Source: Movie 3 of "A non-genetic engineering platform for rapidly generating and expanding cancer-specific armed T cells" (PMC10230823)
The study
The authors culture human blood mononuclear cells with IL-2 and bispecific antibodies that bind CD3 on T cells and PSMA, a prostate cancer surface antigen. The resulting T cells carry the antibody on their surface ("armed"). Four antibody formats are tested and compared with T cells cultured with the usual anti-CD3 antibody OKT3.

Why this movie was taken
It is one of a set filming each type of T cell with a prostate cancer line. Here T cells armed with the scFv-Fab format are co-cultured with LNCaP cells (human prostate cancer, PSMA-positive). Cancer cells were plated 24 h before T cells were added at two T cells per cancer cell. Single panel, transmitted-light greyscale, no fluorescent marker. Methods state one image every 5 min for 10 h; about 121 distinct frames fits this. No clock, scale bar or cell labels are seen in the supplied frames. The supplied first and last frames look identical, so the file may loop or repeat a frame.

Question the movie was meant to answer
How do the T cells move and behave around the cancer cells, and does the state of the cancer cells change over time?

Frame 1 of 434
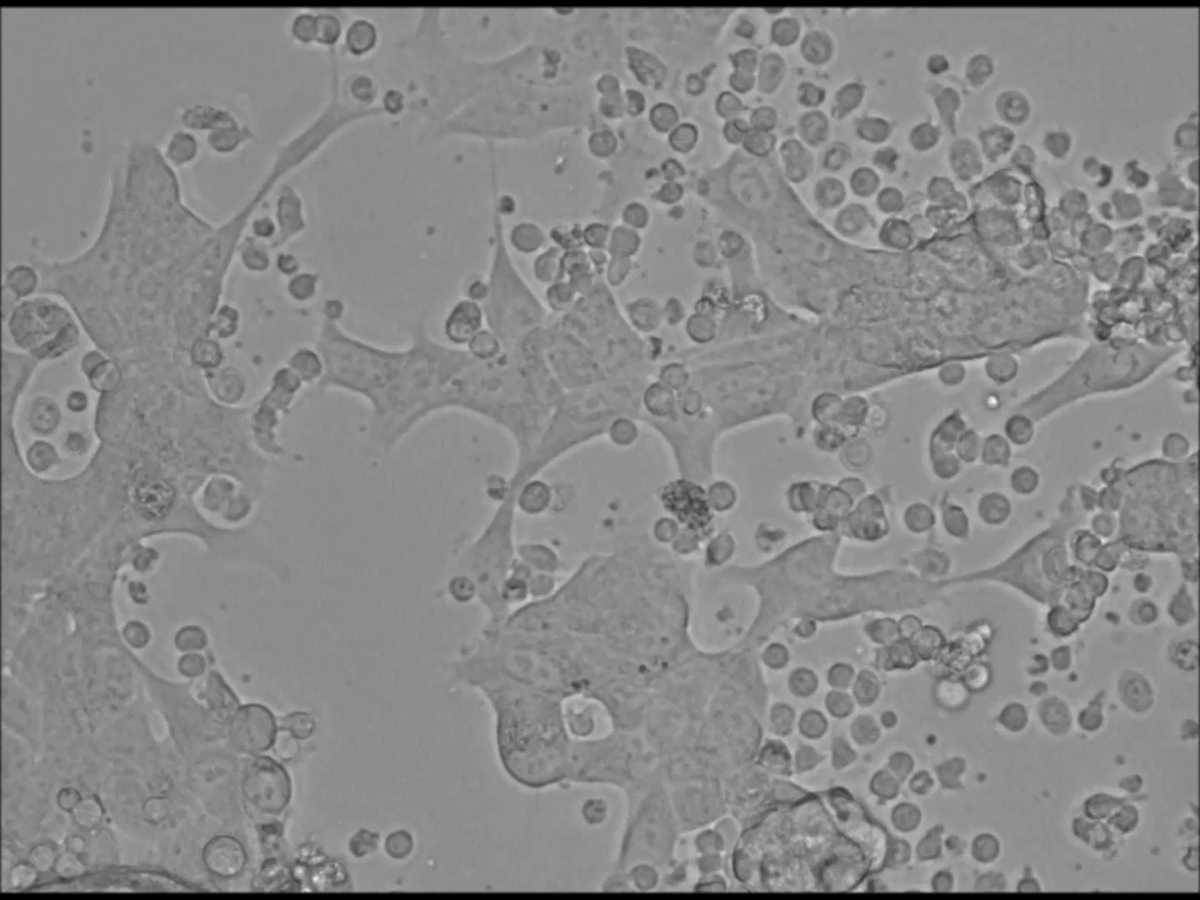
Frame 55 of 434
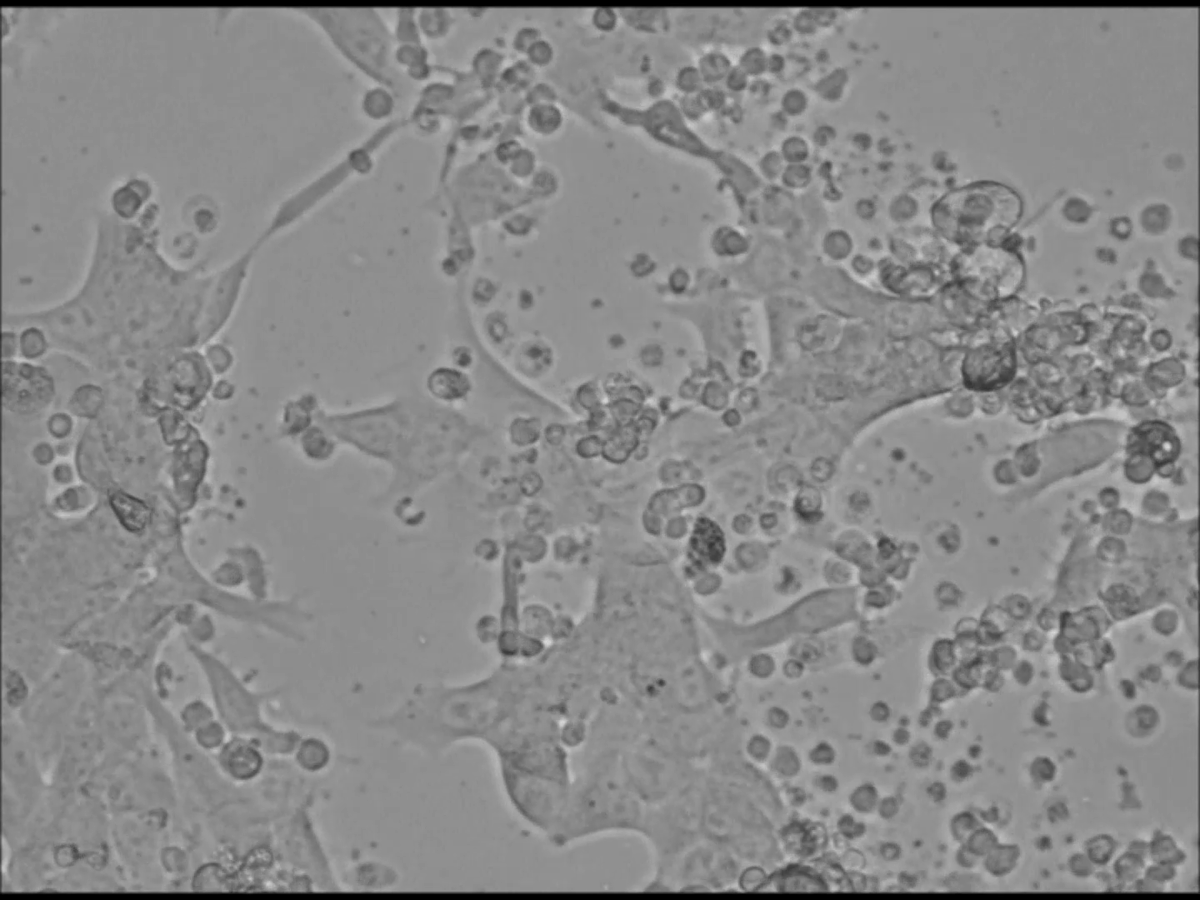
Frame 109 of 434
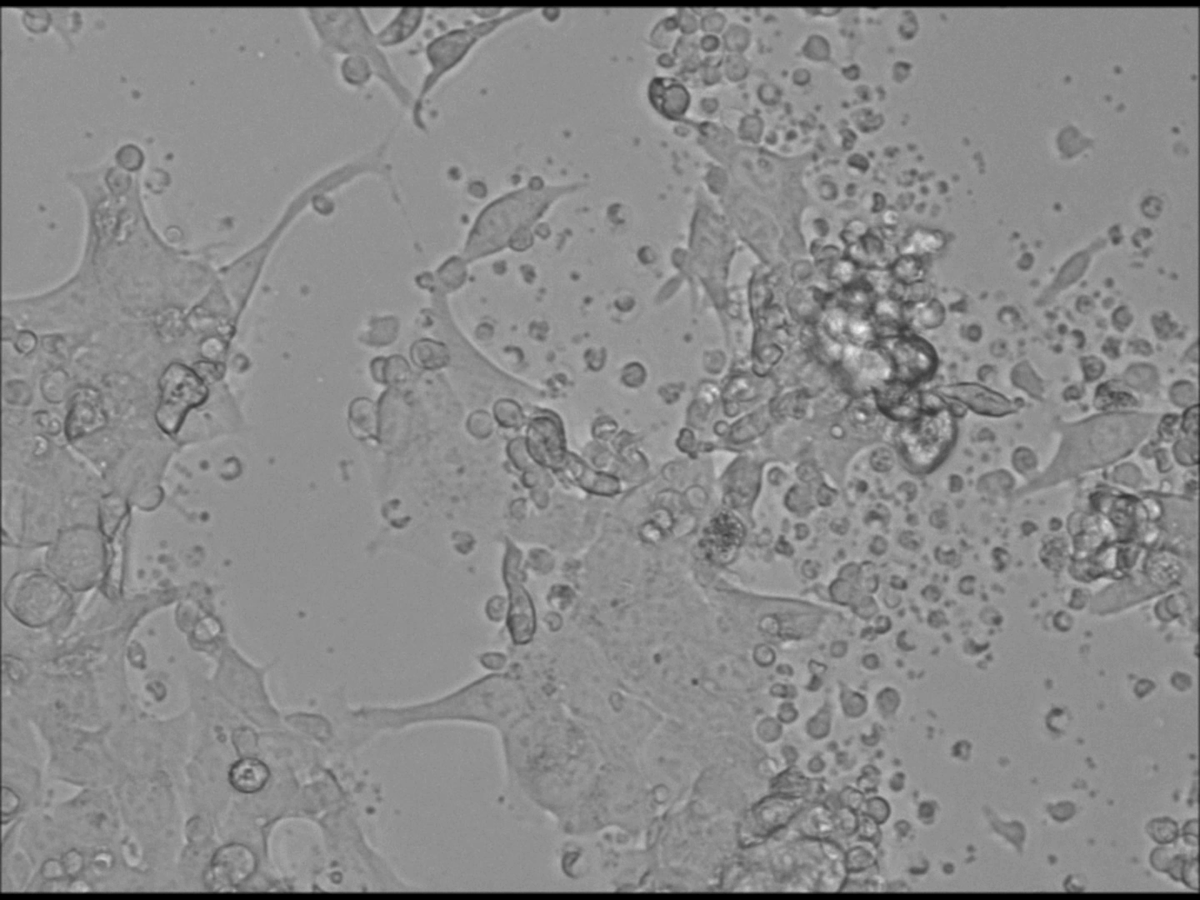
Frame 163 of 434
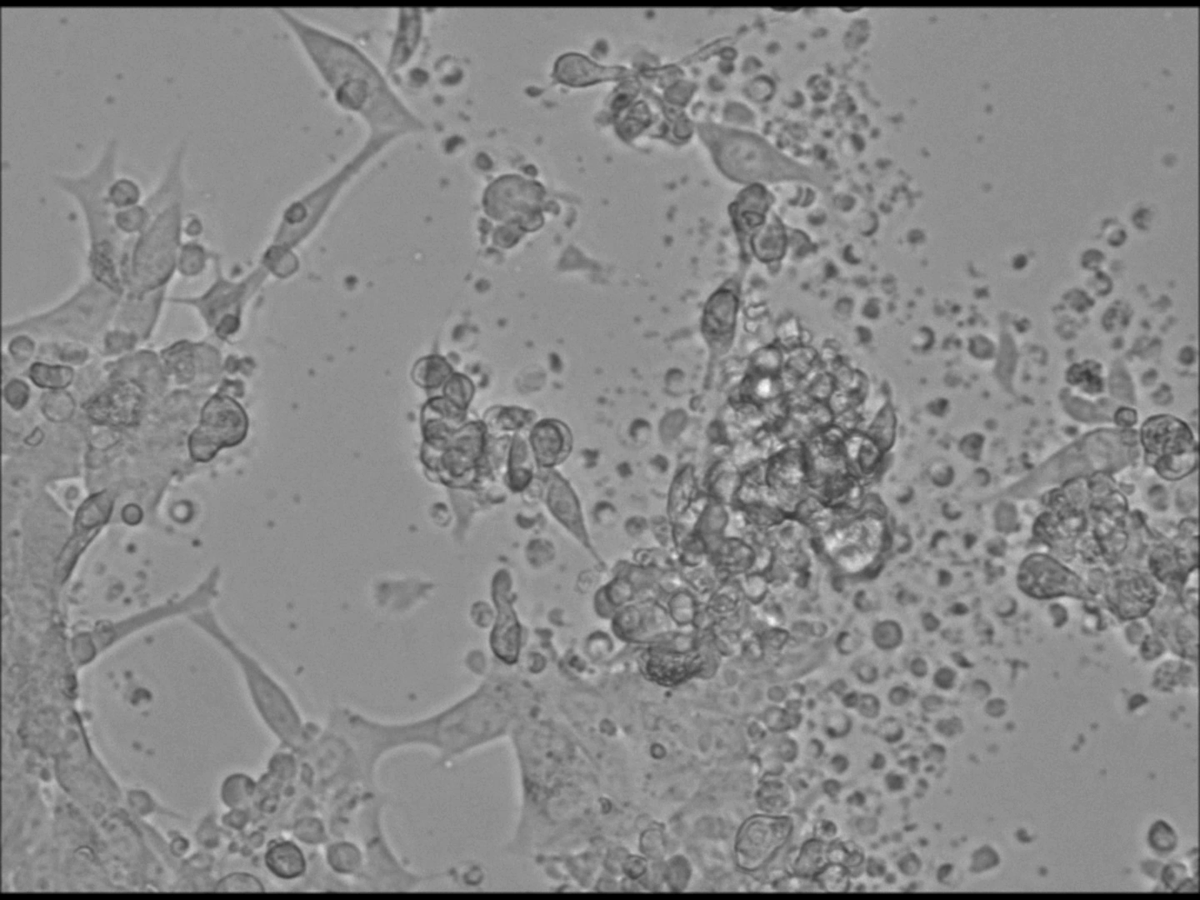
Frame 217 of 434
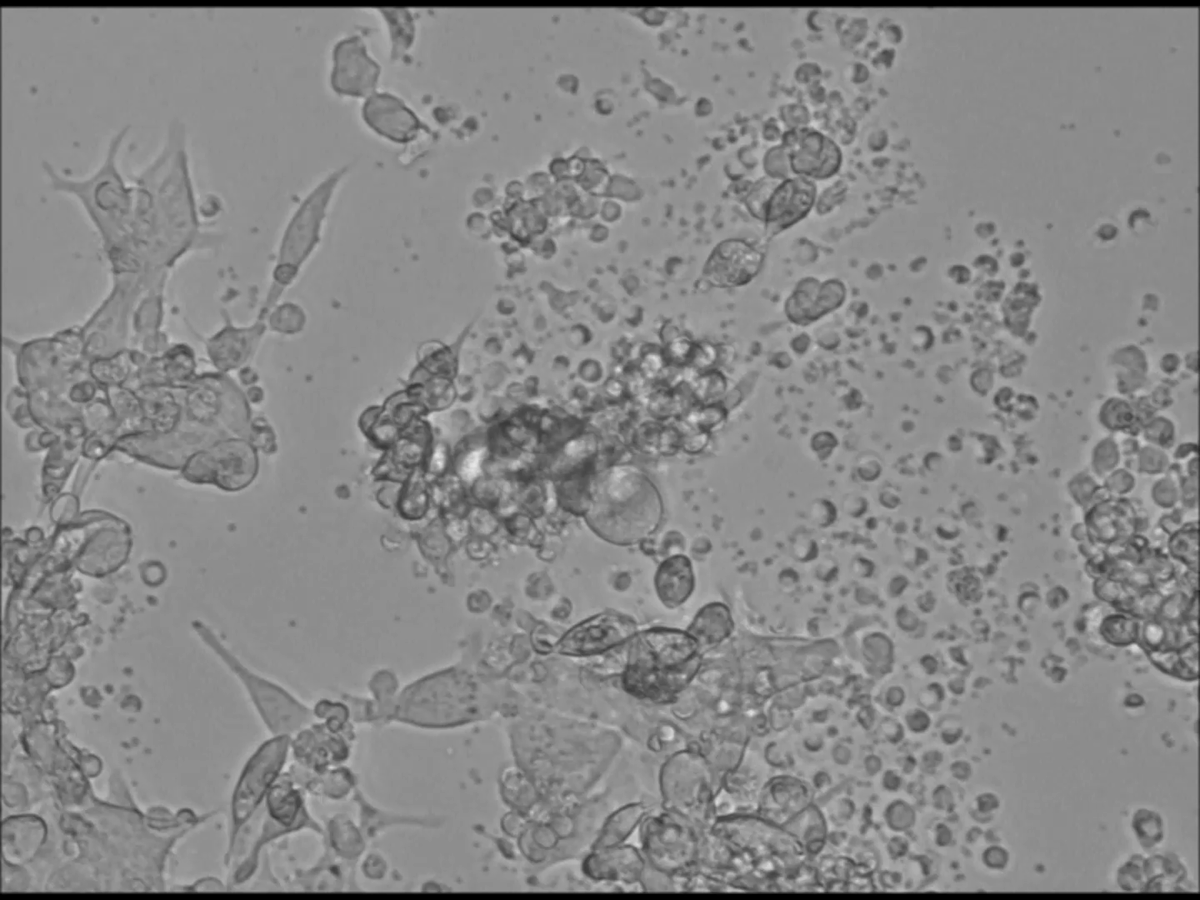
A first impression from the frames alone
A living sheet closes over a small round cell, probably a T cell: possible enclosure or cell-in-cell event. Seen: in frames 1-38 a cell-free gap in the lower sheet holds one T cell-sized round body. The gap narrows to a slit by frames 50-62 and is closed by about 75. The small cell can no longer be picked out there, and a darker granular patch is visible near the site later (about 87-136). My notes recorded the closure but not its occupant. Known: tumour cells can enclose lymphocytes (emperipolesis, entosis). Inference: the T cell may have been covered, engulfed or trapped beneath the sheet, removing a killer and possibly explaining local resistance. It may equally have crawled out or been displaced.

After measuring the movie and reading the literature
Gap closes, but the small cell stays visible
In one event, a hole in a patch of cancer cells closes around a small cell, but that cell stays visible at full frame rate and moves off across the patch, so lasting enclosure was not shown; whether it passed over, under or briefly inside the cancer cells could not be tested.

What this movie cannot tell comes first. Without depth or labels, a lymphocyte over, under or briefly inside a cancer cell can look alike. All that follows concerns one event.

The first reader saw a hole in a sheet of prostate cancer cells close over a small round cell, lost that cell, and suggested engulfment or trapping with local resistance.

The closure is real. The movie holds about 121 distinct images. After alignment to the sheet, the gap keeps its size for about 45 minutes, is a slit by frames 52-59 and is gone by frame 73, at roughly 100 minutes. Spreading cancer cells close small gaps.

The loss of the occupant is not real. It is visible in 13 of 13 inspected images up to frame 49 and in 14 of 14 from frame 52 to 99. A rim score with fairly matched controls places it above the 95th percentile in 14 of 14, though in three of these images a few sheet places score higher. Its outline overlaps the sheet while the slit is open, lies over the closed seam, then shifts about 50 pixels, roughly 20 micrometres. At its last spot the score drops to control level or below in four of four later images. A teardrop cell at the sheet's edge at frame 106 may be the same cell; that link is unproven. The dark patch offered as its trace was there at frame 1.

The best reading is a motile, probable T cell walking over the sheet, at about 0.6. Contrast was mixed: the interior is as bright as the sheet or brighter in some images and slightly darker in frames 88, 95 and 99. Passage beneath (0.25) or brief entry (0.1) remains open. Lasting enclosure at the seam is contradicted. Nor is lasting resistance plotted: tumour area is near zero at 8 h.

The exact event was found in none of five other movies, three of them checked only on contact sheets. Related behaviour was seen in two: a cell crossing from sheet to gap in MOESM4 and a gap closing with T cells still visible in MOESM2.

The passages found in the paper do not discuss this. Killer cells within tumour cells are known, as are lymphocytes crawling inside endothelium. Nothing new is established.

One caution: by eye this field matches the Fab_scFv column of Fig. 3D, although the supplement labels Movie 3 scFv-Fab. Files may be shifted by one.

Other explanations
1. Crawled beneath or between the cancer cells. About 0.25. For: it began on the substrate in a gap that closed around it. Against: outline stays crisp and overlap begins while the gap is open. Not excluded: no depth data.
2. Brief entry into a cancer cell, then release. About 0.1. For: known biology, one focal plane. Against: no vacuole or crescent nucleus seen, about 20 um of movement; 5-min sampling could hide short steps.
3. Lasting engulfment or death of the occupant. About 0.05. Against: intact and displaced up to frame 99, no remnant at its last spot in 4 of 4 images. Destruction in the single interval 99-102 cannot be excluded.
4. Exit by lifting into medium rather than crawling to the edge: about 0.3 for the exit only, independent of the above.
5. Artefact: repeated frames, stage and focus jumps exist, but registration and matched same-image controls exclude them as the cause of the visible occupant. Registration match was 0.69-0.88 for images up to frame 138 and 0.56-0.66 for the last two.

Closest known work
Nearest opened: PMC3824662 (passages). Killer cells enter tumour cells, are wrapped in vacuoles and die by granzyme B reuptake; its introduction says some internalised cells are released intact. Same: killer lymphocyte with tumour cell. Differs: internalisation proven there with labels; here no vacuole was seen and the cell moved off.
PMC5321563 (opened by passages): labelled lymphocytes crawl inside liver endothelial cells, a pattern phase contrast could not show. Same: lymphocyte moving within a monolayer's outline. Differs: endothelium, confocal depth.
PMC5810271 (abstract only): T cells cross and crawl beneath endothelium.
PMC2363284 (abstract only): CD3 bispecific antibodies raise lymphocyte-endothelial interactions.
LEFT AS NEW: nothing established; only one unlabelled example of a lymphocyte-sized cell leaving a closing gap.

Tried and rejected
1. Thresholded gap area: unstable (709 to 1,789 px between adjacent images); replaced by a rough hull.
2. First rim test gave the occupant a position search but not the controls; redone with matched search. The margin shrank, and in frames 63, 66 and 99 some controls scored higher than the occupant.
3. Interior contrast as a depth test: mixed, not decisive.
4. A smaller body (about 15 px) staying in the sheet from about frame 30 to 145, considered as an engulfed T cell: smaller than a T cell and never seen to enter; probably vesicle or debris, identity untested.
5. Granular patch as remnant: rejected, present at frame 1.
6. Six literature searches found no direct match for T cells leaving closing tumour gaps.

